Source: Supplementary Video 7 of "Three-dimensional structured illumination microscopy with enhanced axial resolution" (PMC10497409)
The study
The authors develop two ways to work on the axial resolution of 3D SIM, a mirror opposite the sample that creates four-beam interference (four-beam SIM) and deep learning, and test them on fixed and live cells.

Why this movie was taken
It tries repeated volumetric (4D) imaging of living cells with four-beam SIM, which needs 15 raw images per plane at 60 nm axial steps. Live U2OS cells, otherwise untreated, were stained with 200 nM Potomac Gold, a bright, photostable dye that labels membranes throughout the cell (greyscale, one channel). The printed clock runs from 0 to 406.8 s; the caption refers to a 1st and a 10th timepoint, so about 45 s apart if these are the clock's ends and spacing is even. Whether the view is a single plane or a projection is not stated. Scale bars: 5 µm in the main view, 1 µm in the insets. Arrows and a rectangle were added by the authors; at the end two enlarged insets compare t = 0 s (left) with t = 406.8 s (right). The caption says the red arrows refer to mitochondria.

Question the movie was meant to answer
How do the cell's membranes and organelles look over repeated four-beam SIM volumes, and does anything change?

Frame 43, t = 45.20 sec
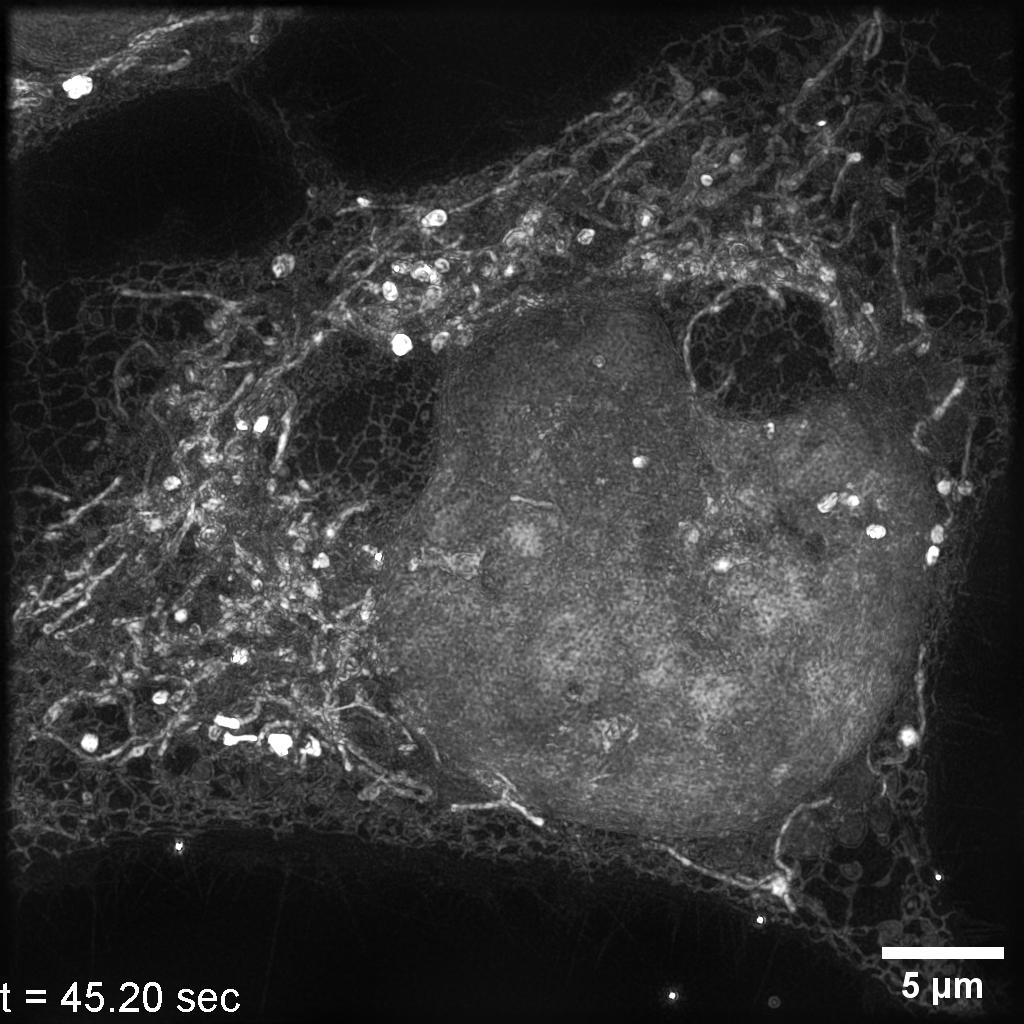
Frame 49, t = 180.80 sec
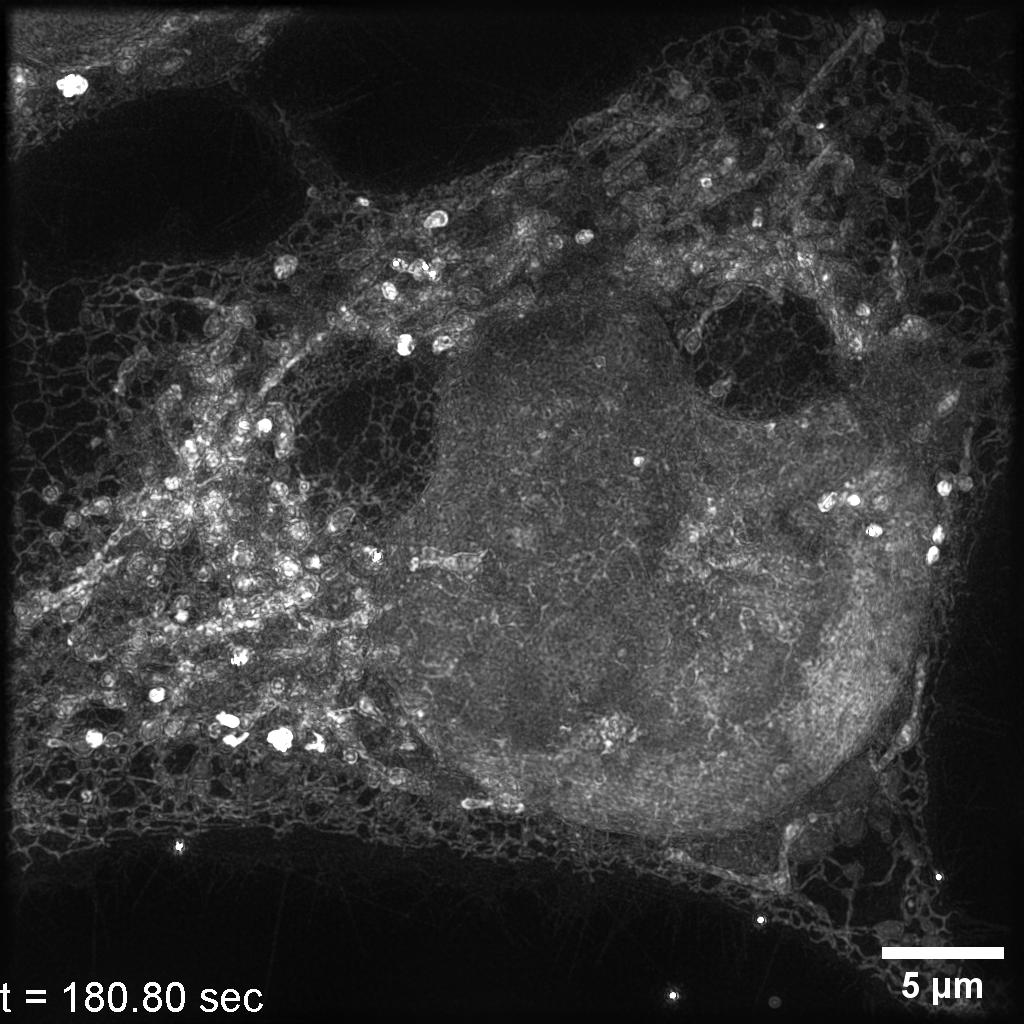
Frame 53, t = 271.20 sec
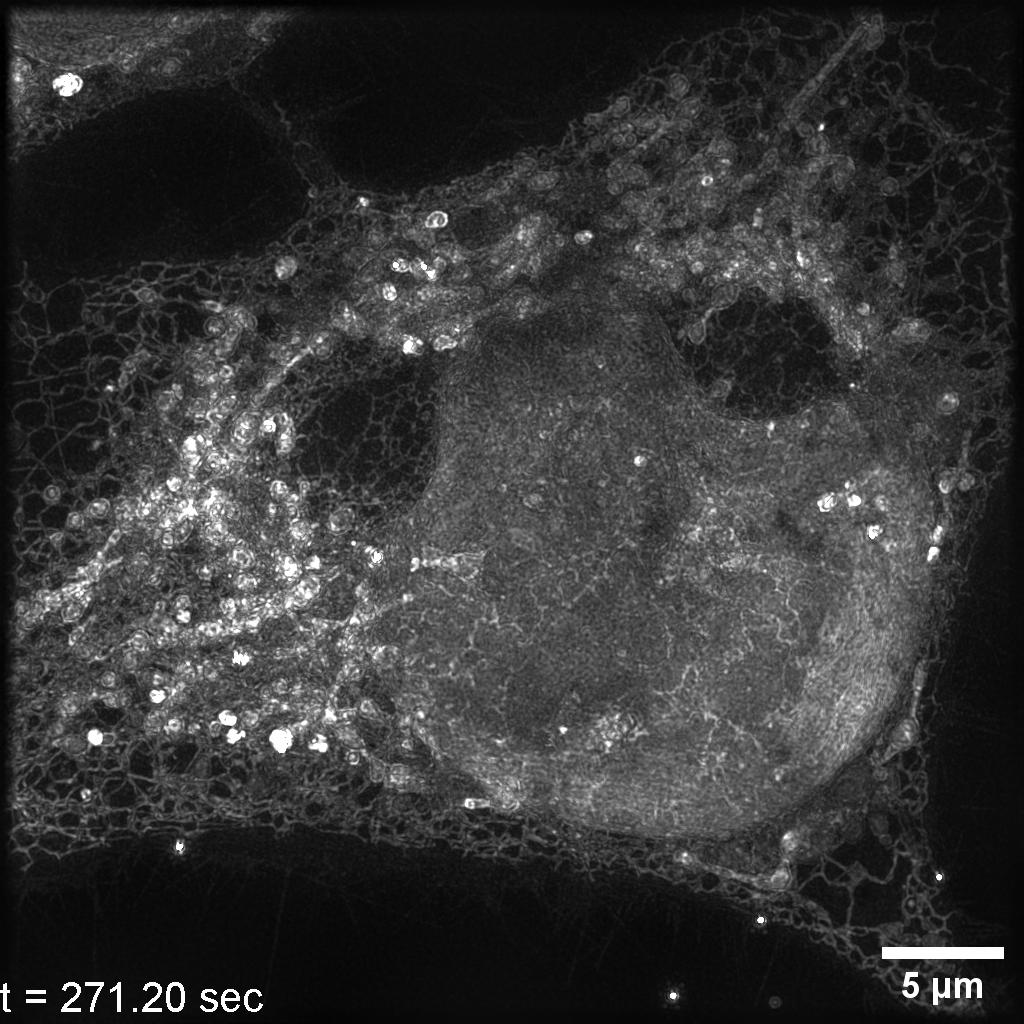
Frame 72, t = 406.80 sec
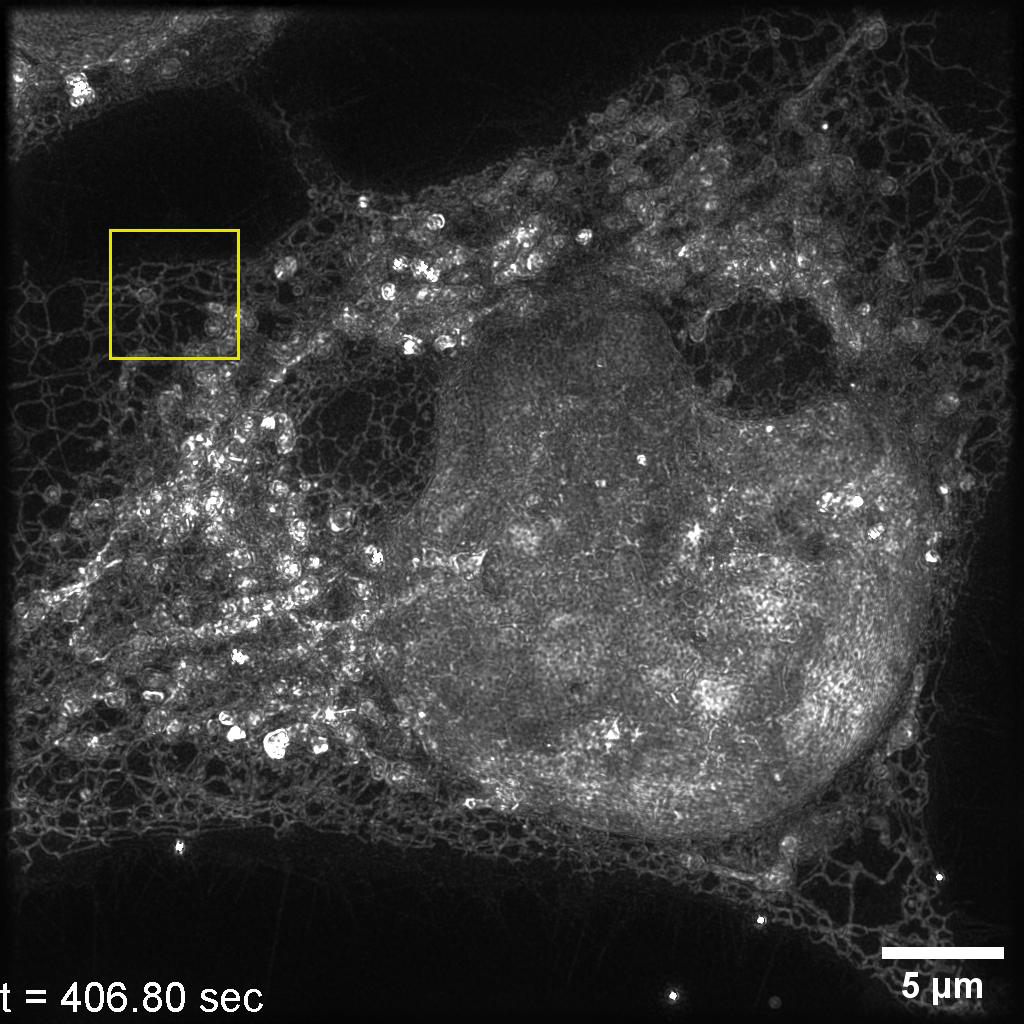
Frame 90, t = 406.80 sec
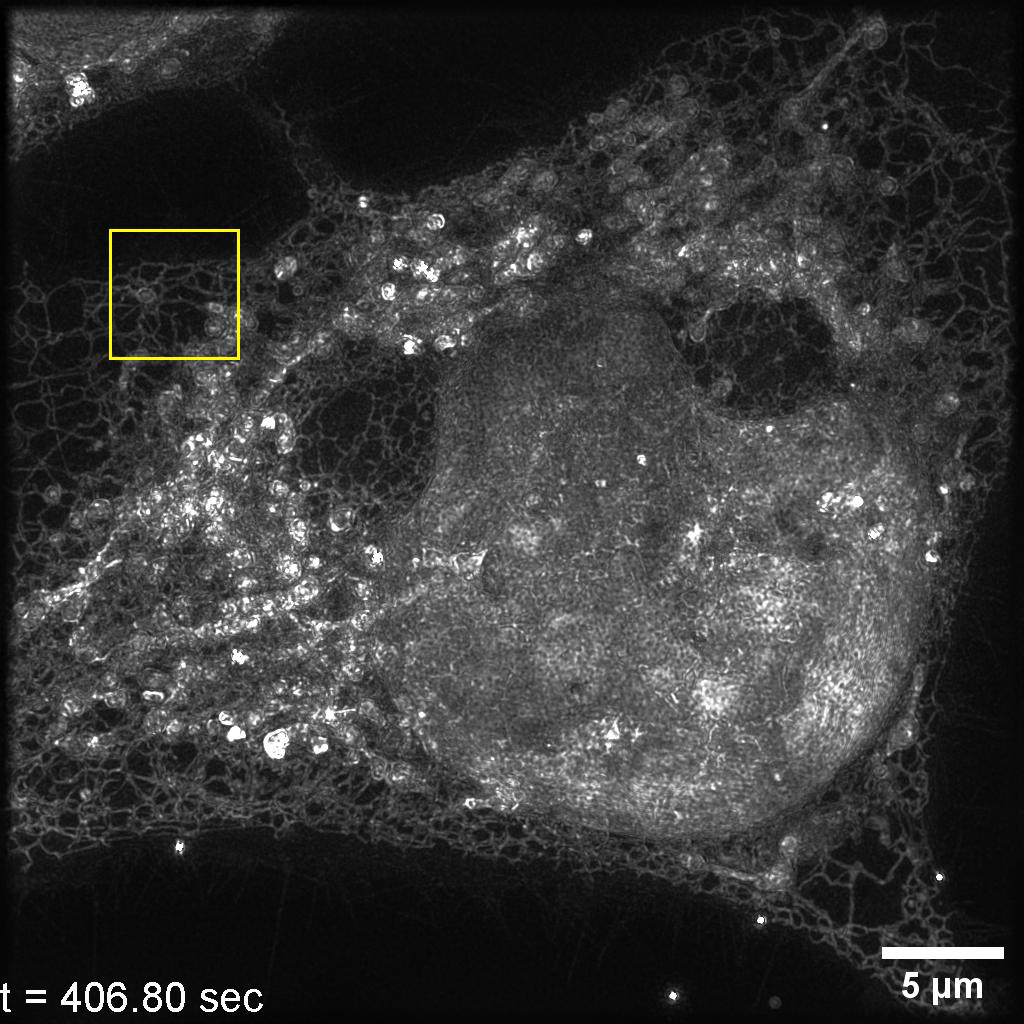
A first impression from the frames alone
Mitochondria change shape in a near-synchronous step after a delay. Seen: at 45 s most mitochondria are still threads, but by 135-181 s rounded, pale-centred and ring-like bodies are widespread, with slower change afterwards. Inference: this looks like a delayed, cell-wide transition rather than steady erosion. A dose threshold is one explanation, such as a permeability transition or a calcium or oxidant burst spreading between mitochondria. Light acting on the dye is the simplest trigger, but the movie has no control for it. A real threshold would give a usable safe dose, in number of volumes, for membrane-dye live imaging.

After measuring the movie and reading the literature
Light-damaged mitochondria swell after a short delay
In one live cell imaged repeatedly with bright light, thread-like mitochondria swell and round up mostly between about 45 and 136 s but not all together, resembling delayed light damage that others have already described.

What is missing comes first: no unilluminated stained control, no second dose and no functional reporter exist here. Light as the cause is the authors' reading and mine; the mechanism is untested. Everything below is one cell.

The mitochondria do change shape, and mostly early. Ten timepoints lie 45.2 s apart. At 0 and 45 s the outlying mitochondria are threads; by 90 s some are shorter and thicker; by 136 s four of the eight I followed show rings or round bodies. Two more thicken by about 181 s and two round only at about 226-271 s. The first reader did not mention the 90 s timepoint, so the apparent step spans at least two intervals.

Delay is moderately supported. Of 86 mitochondrial tiles, 67 change fastest between 45 and 136 s (42 then 25), but 18 of 27 ER tiles change fastest in the first interval. The dip appears in all three mitochondrial regions and under four analysis settings. ER stays sharp and drift is under one pixel.

Several measurements weaken a strict switch. Only two of eight mitochondria, C and G, were clearly wider than control variation at 90 s; ER controls themselves varied by up to 42%. H narrowed first, E did not widen, and A, B and D could not be measured reliably. C widened in every interval, and the line score fell from the start in one region but barely or not at all in others. The lag rests on essentially one interval.

Spread across the cell is unclear. On the left, change came later towards the nucleus (47 tiles, r=0.56), but not in the upper-right region (25 tiles). Thickness and crowding could produce this, so it is a lead for a spreading signal and no more.

The paper already marks these mitochondria as swelling from photodamage and says phototoxicity limited the recording. Its figure shows timepoints 1, 5 and 10. From its settings I infer about 500 J/cm2 per volume. The low-dose Tomm20 movie stays elongated, but is not matched.

The nearest paper opened, PMC10691360, reports lag, swelling and shortening under photo-oxidation with an explicit threshold proposal. PMC8161535 counts usable images before mitochondria widen. What remains new is the onset time for one dye and dose in one cell: a small addition. Varying dose and dark gaps, with unilluminated stained cells, would decide it.

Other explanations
1. Graded damage with no threshold: about 35%. For: C widens at every timepoint, upper-right line score falls from the start, 12 of 86 tiles change most in 0-45 s. Against: mitochondrial excess change over ER is about zero in 0-45 s and -0.11 in each of the next two intervals.

2. Spreading signal (calcium, oxidant or permeability transition passing between mitochondria): about 20%. For: in the left region the dip comes later towards the nucleus (47 tiles, r=0.56 with x, permutation p<0.001; Moran I 0.25, p=0.002). Against: absent in the upper-right region (25 tiles, Moran I 0.08, p=0.14; x r=-0.09). It is post hoc, tiles are not independent, and cell thickness or crowding also changes towards the nucleus. No reporter was used.

3. Loss of membrane potential: uncoupler alone makes ring-like spheroids within minutes (PMC5762872). About 35% as a contributor downstream of light; overlaps with the other explanations and is not separable here.

4. Focus, drift, display or reconstruction artefact as the whole effect: under 5%. Drift is up to 0.9 px, ER stays resolved, and the same round bodies persist. It can affect single widths, as ER controls varied by up to 42%.

5. Dye or handling toxicity without light: about 8-10%; nothing here excludes it.

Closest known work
Nearest, PMC10691360 (opened, passages read): Fast-SIM of photo-oxidised HeLa mitochondria with chlorin-e6. About 0-50 s fluctuation, 50-75 s swelling, then shortening; not uniform between mitochondria; proposes a threshold followed by rapid change. Same: lag, swelling, shortening, unevenness, threshold idea. Differs: added sensitiser, irradiated controls, finer sampling, cell and dye. Left as new: only the onset for Potomac Gold at this dose, in one U2OS cell.

PMC8161535 (opened, passages read): Hessian-SIM; MitoTracker Red mitochondria swell severely at about frame 140 and round after 200; usable frame number set by 150% width. Same: delayed onset and a safe image count. Differs: mitochondrial dyes, 2D.

PMC5762872 (opened, passages read): uncoupler makes tubes shorten to ring-like spheroids in minutes; similar shapes, chemical trigger.

PMC11853634 (opened, passages read): light-induced pearl-necklace mitochondria, about 20 s delay in some microscopes; Drp1-knockdown fibroblasts.

PMC8425930 (opened, passages read): light-activated nonlinear enlargement; 405 nm, involves fusion.

PMC4244163 (opened, passages read): photo-induced reversible pore opening; potential, not shape.

PMC2813265 (abstract only): model of ROS-induced ROS release synchronising mitochondria.

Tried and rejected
Line detector: not usable as a whole-cell count because it also marks ER, vesicles and nuclear texture. Upper right fell 18.4 to 8.0% with no step; left fell 30.2 to 22.8%; upper-middle did not fall overall (19.9 to 20.2%); right rim barely changed (11.3 to 10.5%).

Automated width: clear in C and G, modest in F; H narrowed first, E did not widen, A and D erratic, B lost.

My first statement that there was no ordered front is withdrawn: a check found later change towards the nucleus in the left region, but none in the upper right. Kept only as a lead because it is post hoc and confounded by thickness and crowding.

Video 8 and Video 4 as controls: rejected as unmatched.

